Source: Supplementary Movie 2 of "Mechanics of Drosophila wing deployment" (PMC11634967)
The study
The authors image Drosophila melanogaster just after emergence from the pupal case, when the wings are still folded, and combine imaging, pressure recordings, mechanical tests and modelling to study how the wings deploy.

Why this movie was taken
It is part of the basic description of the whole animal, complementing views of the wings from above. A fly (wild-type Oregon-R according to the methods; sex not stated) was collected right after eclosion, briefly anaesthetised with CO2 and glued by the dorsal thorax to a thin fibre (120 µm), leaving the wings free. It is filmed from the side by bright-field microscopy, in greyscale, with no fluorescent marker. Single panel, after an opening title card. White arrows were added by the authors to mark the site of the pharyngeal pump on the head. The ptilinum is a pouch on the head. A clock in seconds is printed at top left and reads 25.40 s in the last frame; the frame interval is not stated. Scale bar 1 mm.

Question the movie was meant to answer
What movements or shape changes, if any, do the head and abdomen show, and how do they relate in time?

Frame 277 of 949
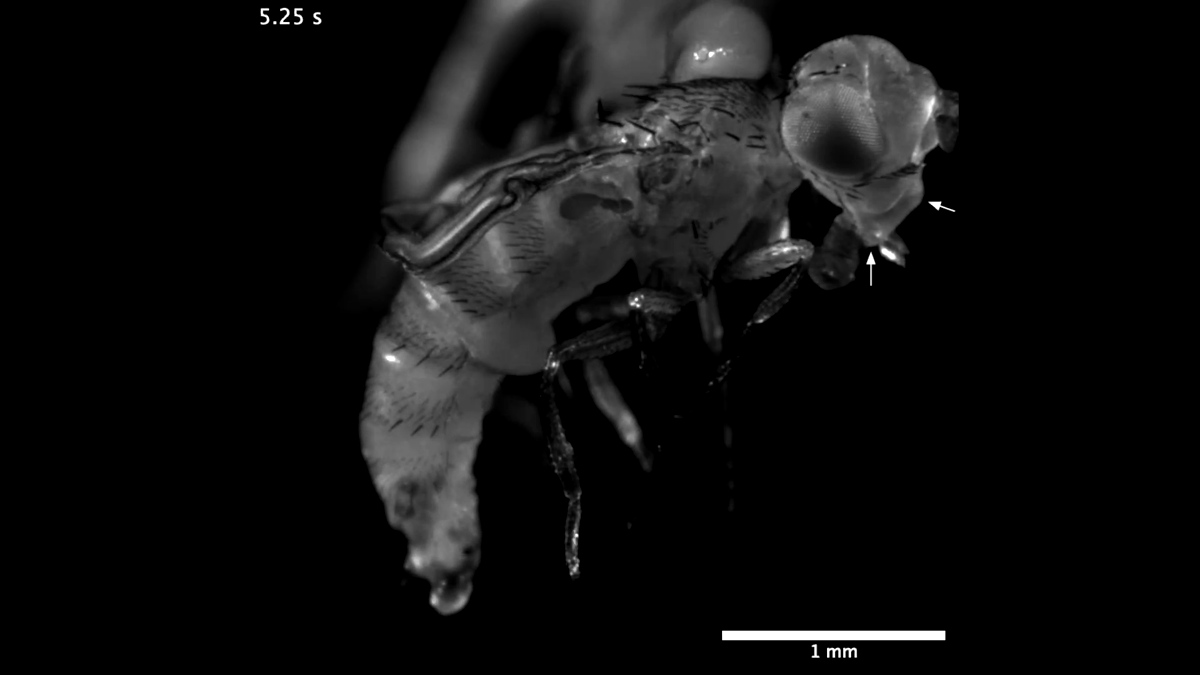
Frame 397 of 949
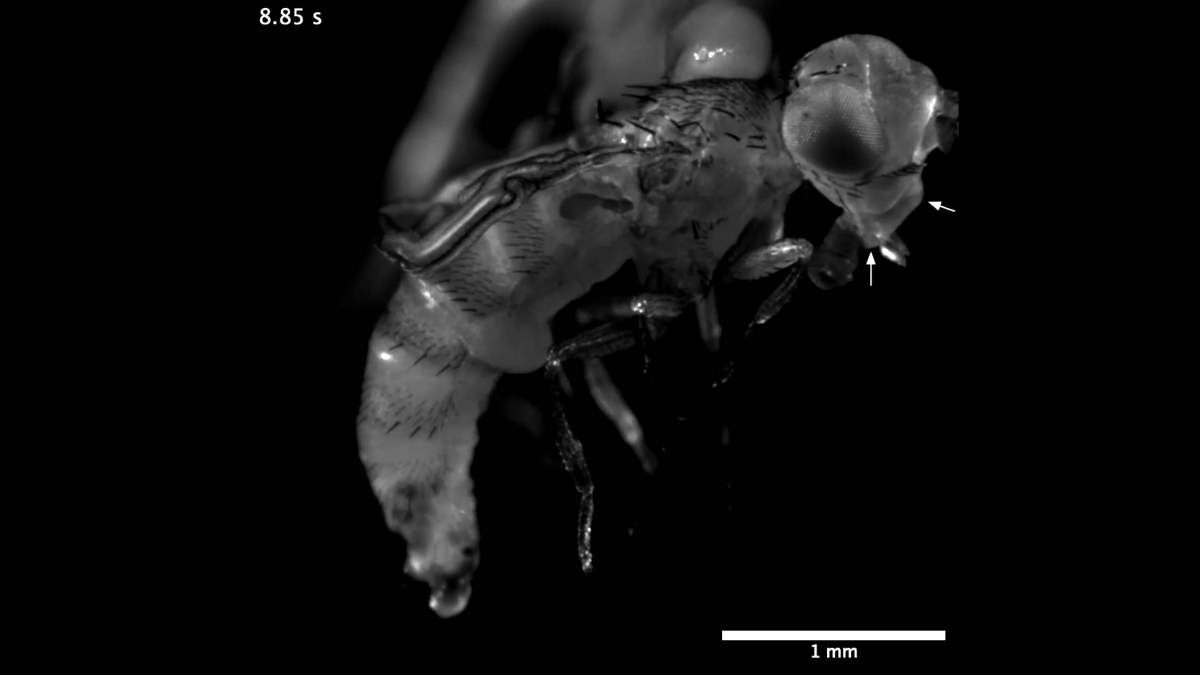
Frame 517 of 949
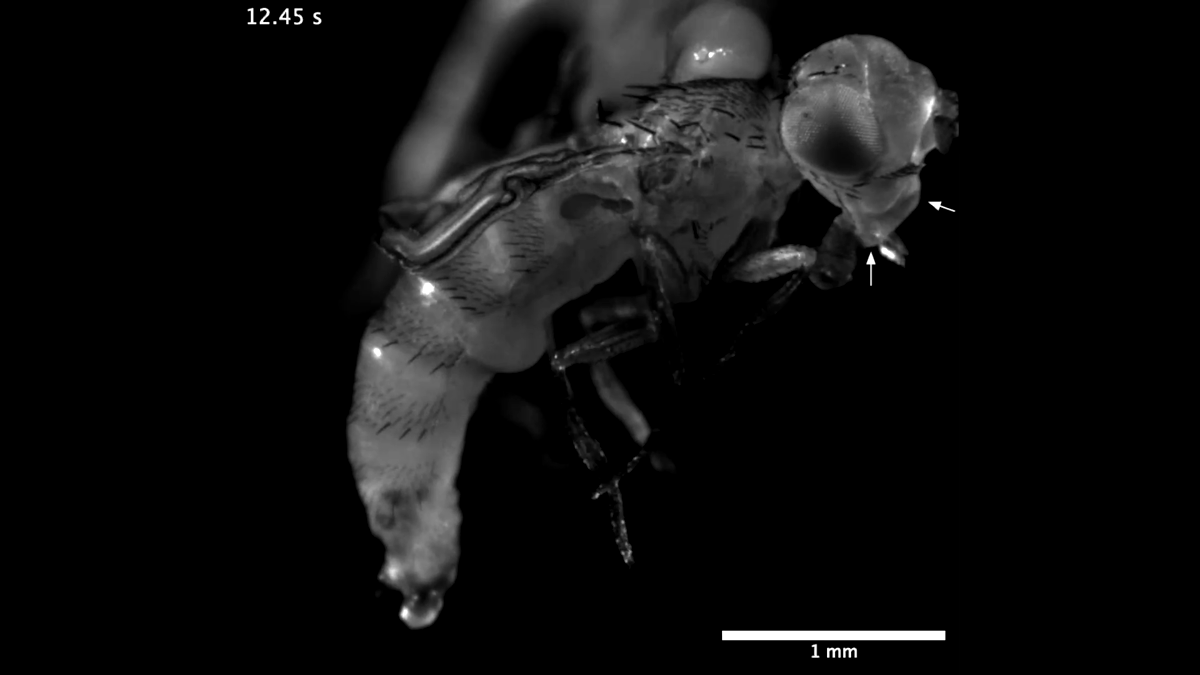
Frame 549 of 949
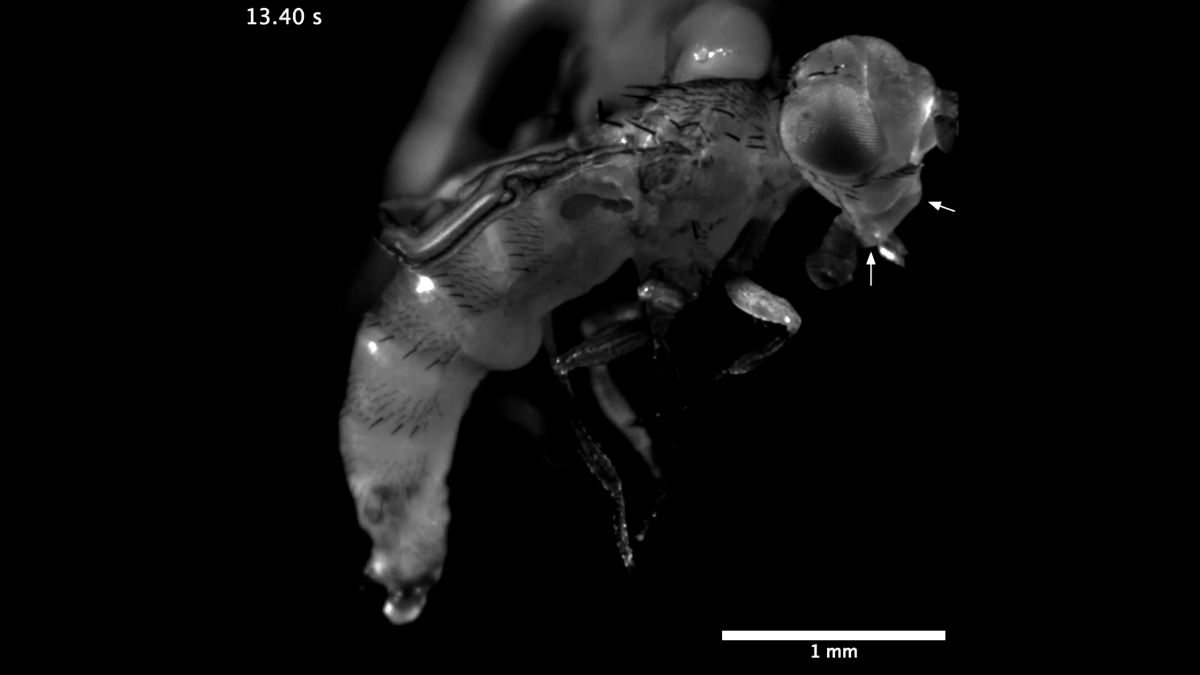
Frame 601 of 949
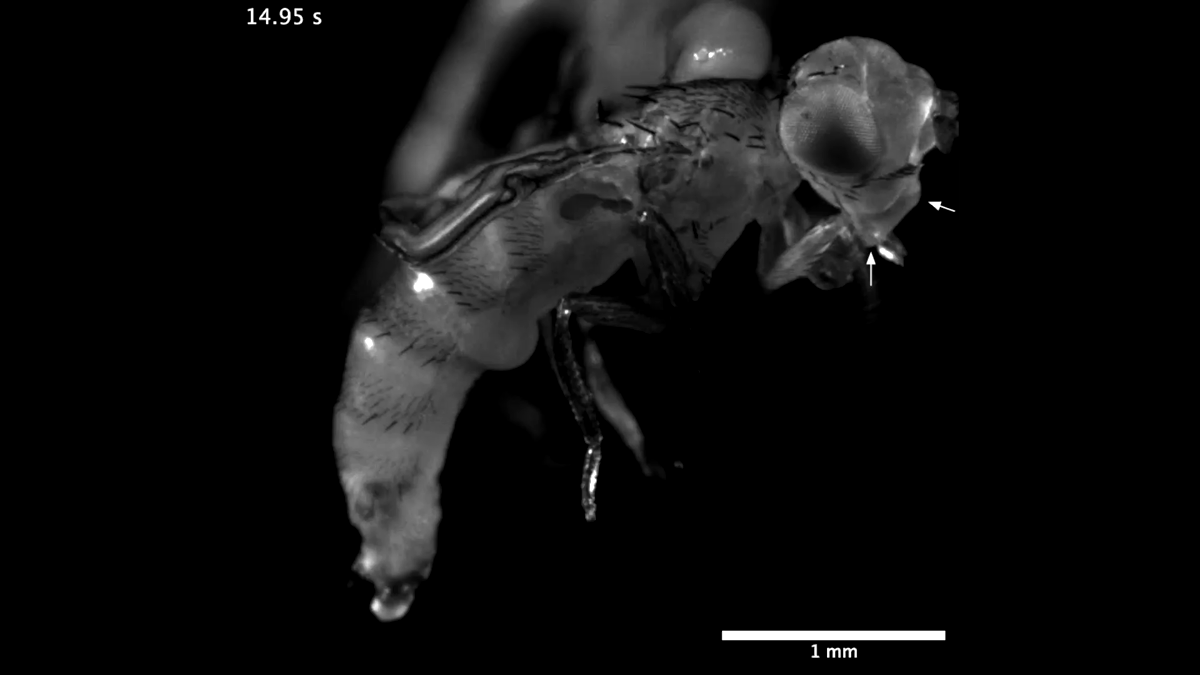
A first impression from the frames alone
Long quiet spells of the legs coincide with slow bulging of the head front. Seen: the legs largely quieten from about 3 to 11.5 s and again after about 23 s. These are the two long spells in which the head front bulges while abdominal length and girth hardly change. Leg sweeps accompany the release from about 12.4 s, when the head front flattens. Known: in other work on newly emerged flies, locomotor and perching phases alternate with or precede sustained expansion behaviour. Inference: the fly may switch within seconds between a leg-active state and a still, pressurising state, before any wing opening. Counterexample: the head also bulges at 15.5-17.5 s while the legs move, so quiescence is not required when the abdomen contracts strongly.

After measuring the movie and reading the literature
Head pouch swells while a fly's legs rest
In one 25-second film of one newly emerged fly, the soft pouch on the head swelled mainly when the legs were still and shrank when they moved, but the match could be chance, abdominal shape fits about as well, and in a second fly the pouch filled while the legs kept moving.

A newly emerged fly raises its body pressure to open its wings; the ptilinum, a soft pouch on the head, shows some of this from outside. The first reader saw the pouch bulge slowly while the legs were still and flatten when they moved, and suggested a switch between moving and still, pressurising states.

The main test goes against that idea. Leg motion and pouch growth are no better matched than shifted copies of the signals (p=0.11). In Movie 1, the only other film where it can be scored, the sign is opposite and not significant (rho +0.20 to +0.35): the pouch fills with legs moving (20-30%), and sinks slightly in the one long quiet spell. Pressure was not recorded with either film.

What is seen is real in this one fly. The front outline advances about 22 um from 3 to 8.7 s, recedes from 11.3 to 15.6 s, and rises again twice. The ocelli move with it while eye and antenna hardly do, so it is not head turning. Leg motion is about three times lower in 3.3-12 and 23.2-25.4 s than in 12.4-23 s. Three of four rises occur mostly with quiet legs, and three of three falls with active legs; the exception, 15.5-17.1 s, rises with legs moving. The longest quiet spell also ends with the pouch already falling.

The abdomen gives a partial alternative. Its silhouette has little net change during the main rise (-1.3%), as the reader said, but swings by 4-7% within the spell, and it re-expands as the pouch starts to fall, before full leg sweeps though along with the first small leg movements. Abdominal area change is related to pouch change (rho -0.35 to -0.44, p<=0.027). Yet only 7 of 11 abdominal swings go opposite to the pouch, area level hardly predicts pouch level (-0.12 to -0.20), and the pouch rises 0.9 px at 15.6-16.3 s with no area change. By pouch events, legs and abdomen tie at six of seven. A post hoc test keeps a leg term after allowing for area (p=0.019).

The cautious reading is a pouch that passively reports pressure and volume set by swallowing, abdominal squeeze and posture, with leg stillness a loose or chance companion. That cause is inference.

The paper reports pumping, contraction, pouch inflation and a pressure trace with dips; supplementary pages 2-3 show wings only. The expansion-decision papers could not be opened. Side views of several flies with pressure would decide it.

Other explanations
A. Switch between leg-active and still-pressurising states (first reader), ~10%. For: 6 of 7 events; leg term remains after allowing for area (partial -0.41, p=0.019, post hoc). Against: p=0.11 unadjusted; 15.5-17.1 s rise with active legs; pouch held near 100.3 px at 17.5-21 s with active legs; Movie 1 opposite sign.
B. Leg and abdominal-swing movement or posture vents the pouch mechanically, ~20%. For: 3 of 3 falls are active; tip swings ~50 px at 11.75-14 s as pouch falls. Against: tip position vs bulge rho 0.26, p=0.42; pouch rises 22.6-25 s with tip still back.
C. Plain coincidence of slow signals with no shared cause, ~20%. For: p=0.11 and one fly. Against: 3 of 3 falls active.
D. Head turning or registration error, ~2%. Against: eye and occiput steady.
E. Recovery from CO2 or gluing, ~3%; untestable.

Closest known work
Nearest opened: PMC11634967 (source, passages): same - pump, abdominal contraction, ptilinum and pressure together; left as new - only the second-scale swelling and release in this fly, and its loose match to leg stillness. PMC3789788 (opened, passages): cites Luan 2012 (expansion program from one neuron pair) and Peabody 2009; no leg-head timing in passages read. PMC10448111 (opened, passages): expansion within ~30 min of eclosion; no ptilinum or pressure. PMC6936260 (opened, no match for walk, perch, ptilinum, swallow). PMC5500141 (opened, references only). PMC2668124 (Peabody 2008): not available; its perch/expansion phases are memory only, so prior description cannot be ruled out. PMC6465363 (abstract only): abdominal movement and hemocoel pressure in a beetle.

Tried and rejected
Head turning; repeated frames; other leg boxes and thresholds; other abdominal thresholds; leg lead/lag (no clear peak); leg motion from Movie 5 (only 36 images). Movie 1 brightness is affected by glare, so the pouch outline was also measured; it detects the visible deflation at ~466 s. Several tests were run without multiple-test correction. My earlier statement that abdomen clearly beats legs was narrowed: event counts tie.

